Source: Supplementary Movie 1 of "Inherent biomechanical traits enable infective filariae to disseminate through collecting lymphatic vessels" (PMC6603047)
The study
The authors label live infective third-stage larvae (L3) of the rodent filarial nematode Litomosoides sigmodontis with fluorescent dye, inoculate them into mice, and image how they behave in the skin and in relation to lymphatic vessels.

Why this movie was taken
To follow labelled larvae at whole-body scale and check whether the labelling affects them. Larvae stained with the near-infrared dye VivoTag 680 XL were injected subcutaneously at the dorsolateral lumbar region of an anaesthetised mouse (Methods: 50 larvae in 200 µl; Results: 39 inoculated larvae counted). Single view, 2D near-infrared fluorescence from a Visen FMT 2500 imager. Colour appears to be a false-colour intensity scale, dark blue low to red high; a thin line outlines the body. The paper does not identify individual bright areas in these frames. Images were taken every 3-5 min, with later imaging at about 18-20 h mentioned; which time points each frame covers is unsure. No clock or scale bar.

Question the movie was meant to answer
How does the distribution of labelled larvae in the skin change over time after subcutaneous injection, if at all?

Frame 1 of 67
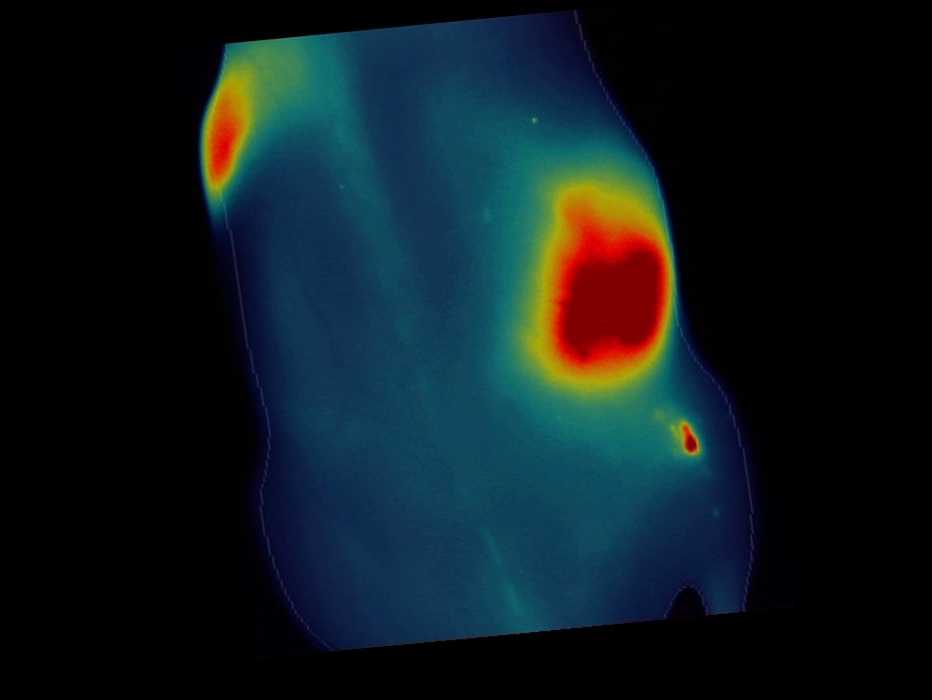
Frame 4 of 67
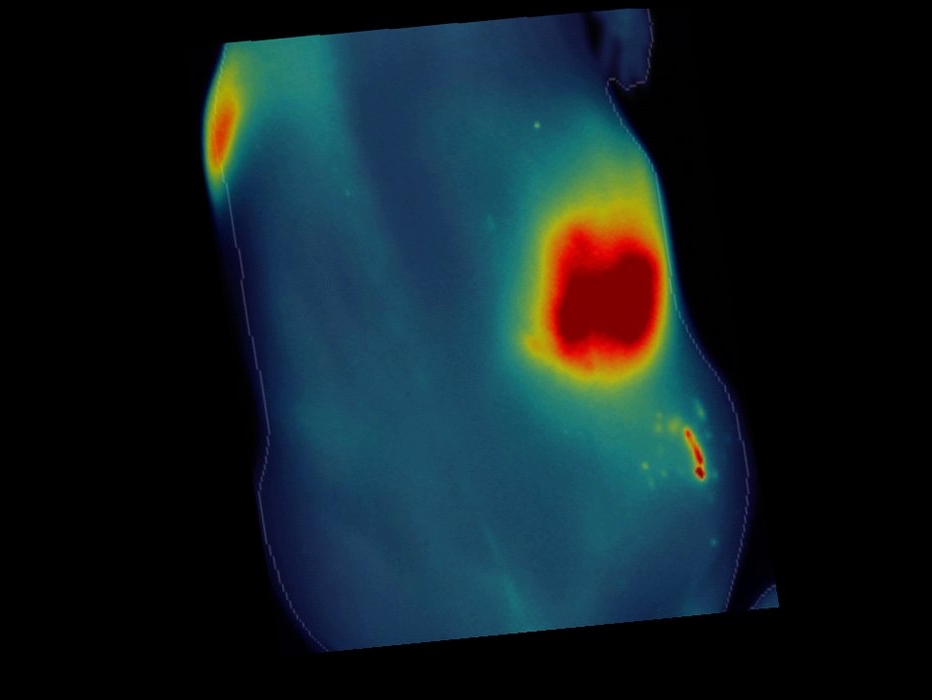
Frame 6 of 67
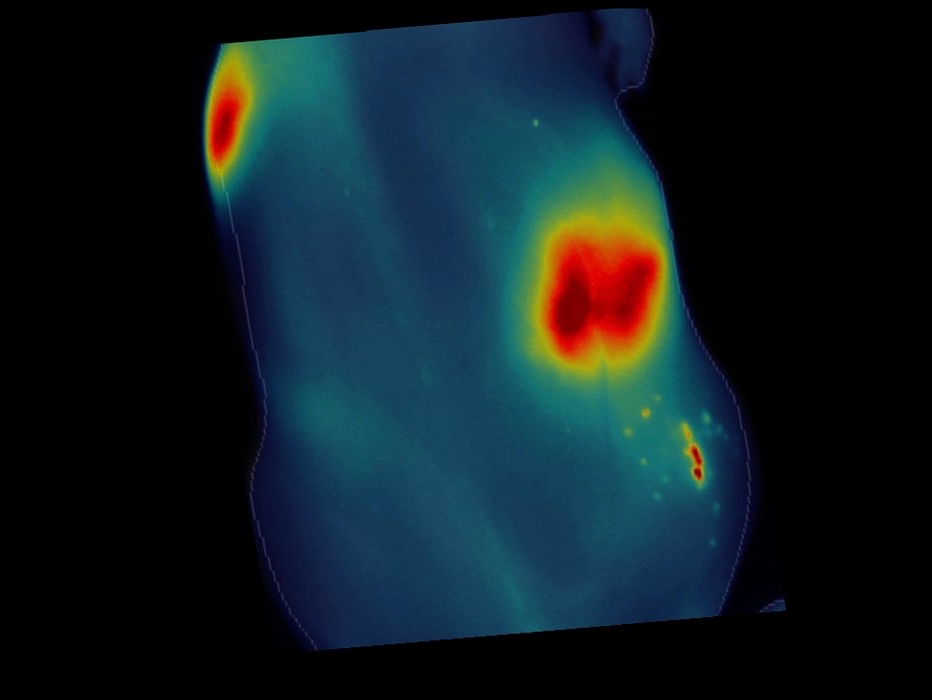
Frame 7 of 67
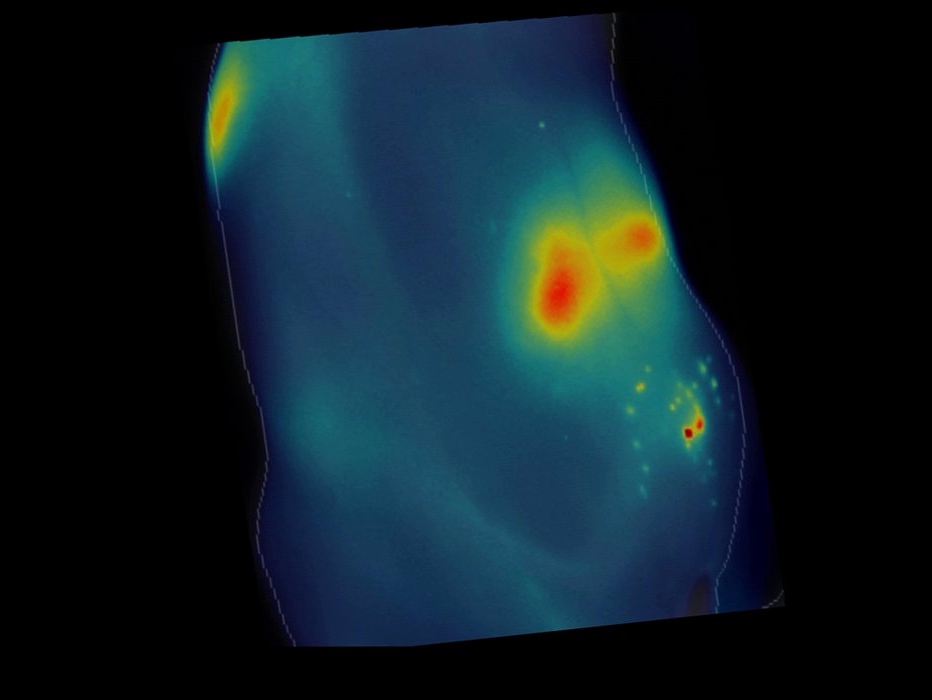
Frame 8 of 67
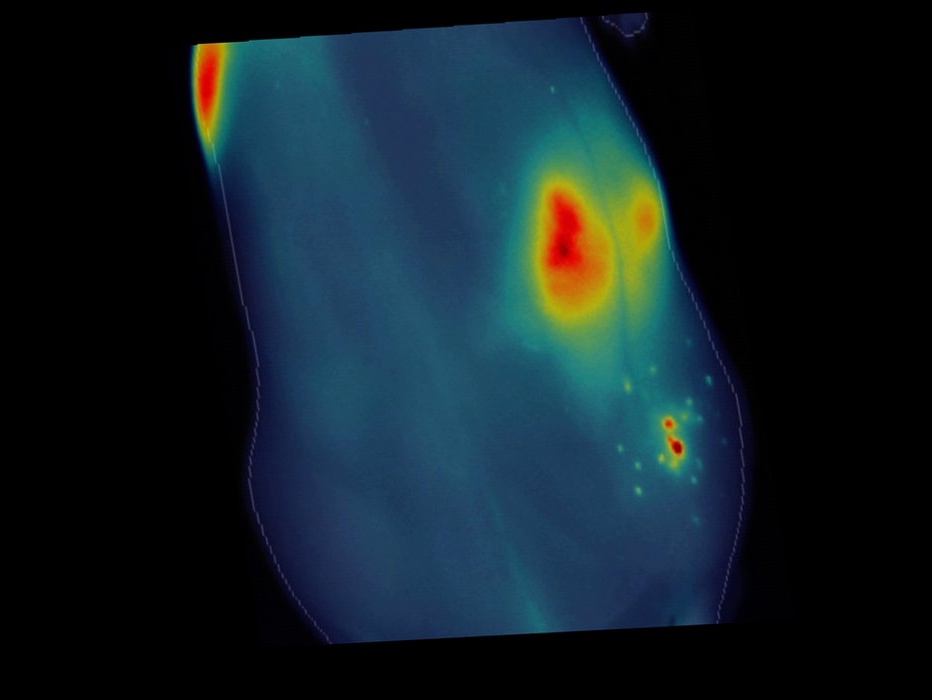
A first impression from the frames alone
Main dispersal coincides with the period of large posture changes. The deposit breaks up over the same early frames in which body outline, hip shape and both flank patches change repeatedly. From about frame 10 the outline is nearly constant and the spread of the larvae also plateaus. The notes treat posture as a tracking nuisance, but this coincidence suggests handling, muscle movement, skin stretch or unequal time gaps could have driven or assisted the spread. Early larval activity after warming, or absorption of the injected fluid, would give a similar time course.

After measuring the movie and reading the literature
Larvae scatter before the mouse's largest posture changes
In this one mouse, four of the five clearest drops in how tightly the injected worm larvae were clustered came while the body outline was almost still, so posture change is a poor match for their spread, although what causes the spread was not tested.

Cause cannot be tested here. There is one mouse and one movie, with no timestamps, handling record, killed larvae or second whole-body movie.

The reader saw larvae leave their deposit while the mouse's posture changed. Coarsely this is right: both change most in the first ten frames. Frame by frame they mostly separate. In frames 1-63, five steps lose more than 0.05 of the signal share in the densest disc, and four of these five come with outline change of 0.011 or less. Of five large outline steps, one (3->4) has such a loss. One of the four still-outline drops, 16->17, later reverses.

The cluster goes from 0.75 of its signal in an 18 px disc to 0.30 by frame 6, before the largest posture changes at 6->10. Over 6-10 the share rises in seven of seven detector settings. Near the deposit the hip edge moves only 2 px at 1->2 but 20 px at 7->8. The share is roughly flat over frames 9-15, then falls from 0.45 to 0.24 over frames 20-23. One bright clump moves 39 px at 21-23, while 14 of 20 peaks match with shifts of at most 7.8 px.

Several measurements go the other way. The streak lengthens at 3->4, a posture step, and share scaled to cluster size falls most there. Weighted spread rises 4.6 px at 6->7. The 24->25 step shows a drop in two of seven settings. Correlations over all steps are near zero, weakly positive in four of seven settings; over the first nine steps all seven are negative. Rigid registration removes whole-body shifts, and hip rotation may hide spread.

My preferred cause, flattening of the 200 ul bolus plus larval movement, is inference at about 45%. Four of 15 spots in frame 2 lie 29-44 px from any frame 1 peak, which looks far for dermal crawling, but scale and interval are uncertain.

The source paper already reports that 29 of 39 larvae left the site. Its Supplementary Fig. 1, which plots this, was not available; Figs 1 and 2 do not show it. Fast early exit is also known for Strongyloides larvae. What is left is a negative check in one mouse: posture is a poor match for the spread, but a contribution is not excluded.

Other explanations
Active larval escape without fluid help, about 25%: for, the authors' reading, the paper's burst movement and the independent clump move at 21-23; against, the first-interval distances look large for dermal crawling, on a guessed scale.
Unequal time gaps, about 15%: for, intervals are stated only as 3-5 min, and 2->3 and 4->5 differ less than 1->2 and 3->4 (mean pixel difference 2.57 and 1.93 against 4.41 and 4.41); against, no clock to test it.
Posture or handling as main driver, about 10%: for, 3->4 (outline 0.033, streak 43 -> 58 px) and the SD rise at 6->7; against, the 1->2 drop at a still outline, the share rise over 6-10 in 7 of 7 settings, and correlations near zero. Rigid registration removes whole-body shifts, so the outline understates repositioning.
Other, about 5%.
Foreshortening at 6->10 is a measurement caveat: it could hide real spread. Scaling to cluster size still gives no net drop (0.33 -> 0.41).

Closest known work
Nearest: PMC6603047, the source (opened). Same movie; reports escape of 29 of 39 larvae and bursts in ear dermis. Left as new: only the frame-by-frame comparison of spread with outline change, a negative check in 1 mouse.
PMC8406770 (opened, passages): viable Strongyloides ratti L3 in the injected foot fall within 10 min and appear in the leg; same rapid exit, different worm and method.
PMC6978462 (opened, passages): labelled L. sigmodontis in ear skin, about half still at the site at 3 h; no posture test in the passages read.
PMC10704085 (opened, passages): antibody bolus in ear grows 10-15% in area in the first hour under anaesthesia; not larvae; names muscle movement as a factor in absorption.
PMC9851243 (not opened; abstract): injection causes fluid flow and tissue deformation.

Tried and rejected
Correction to the first version: it said no setting showed a positive correlation. Over all pairs 4 of 7 are weakly positive (rho 0.03 to 0.13, p 0.33 or more) and 3 of 7 weakly negative; over the first nine steps 7 of 7 are negative (-0.32 to -0.72, one with p = 0.03). It also said no plateau after frame 10; the share is in fact roughly flat over frames 9-15.
Hip-edge motion against share drop: rho 0.10 (p 0.42) overall, -0.67 (p 0.05) for the first nine steps.
A check failed. A check's detector undercounted. A check's fired on body edges; its rho of 0.67 overall and 0.55 for frames after 10 goes against my reading but is rejected because edge hits move with the outline.
Weighted SD is unreliable in frames 1-3 of a check (38, 47, 47 then 37), perhaps from the flank patch, and its -9.2 at 3->4 is not used.
The clump also drifts up and returns over frames 15-21, so its motion is not purely outward. The share rises again from 0.24 to about 0.34 by frame 50.
Bottom-edge field angles were unstable. Mid-back shift 1->2 (0.8 px) has a registration error of 0.47, so it is weak support.

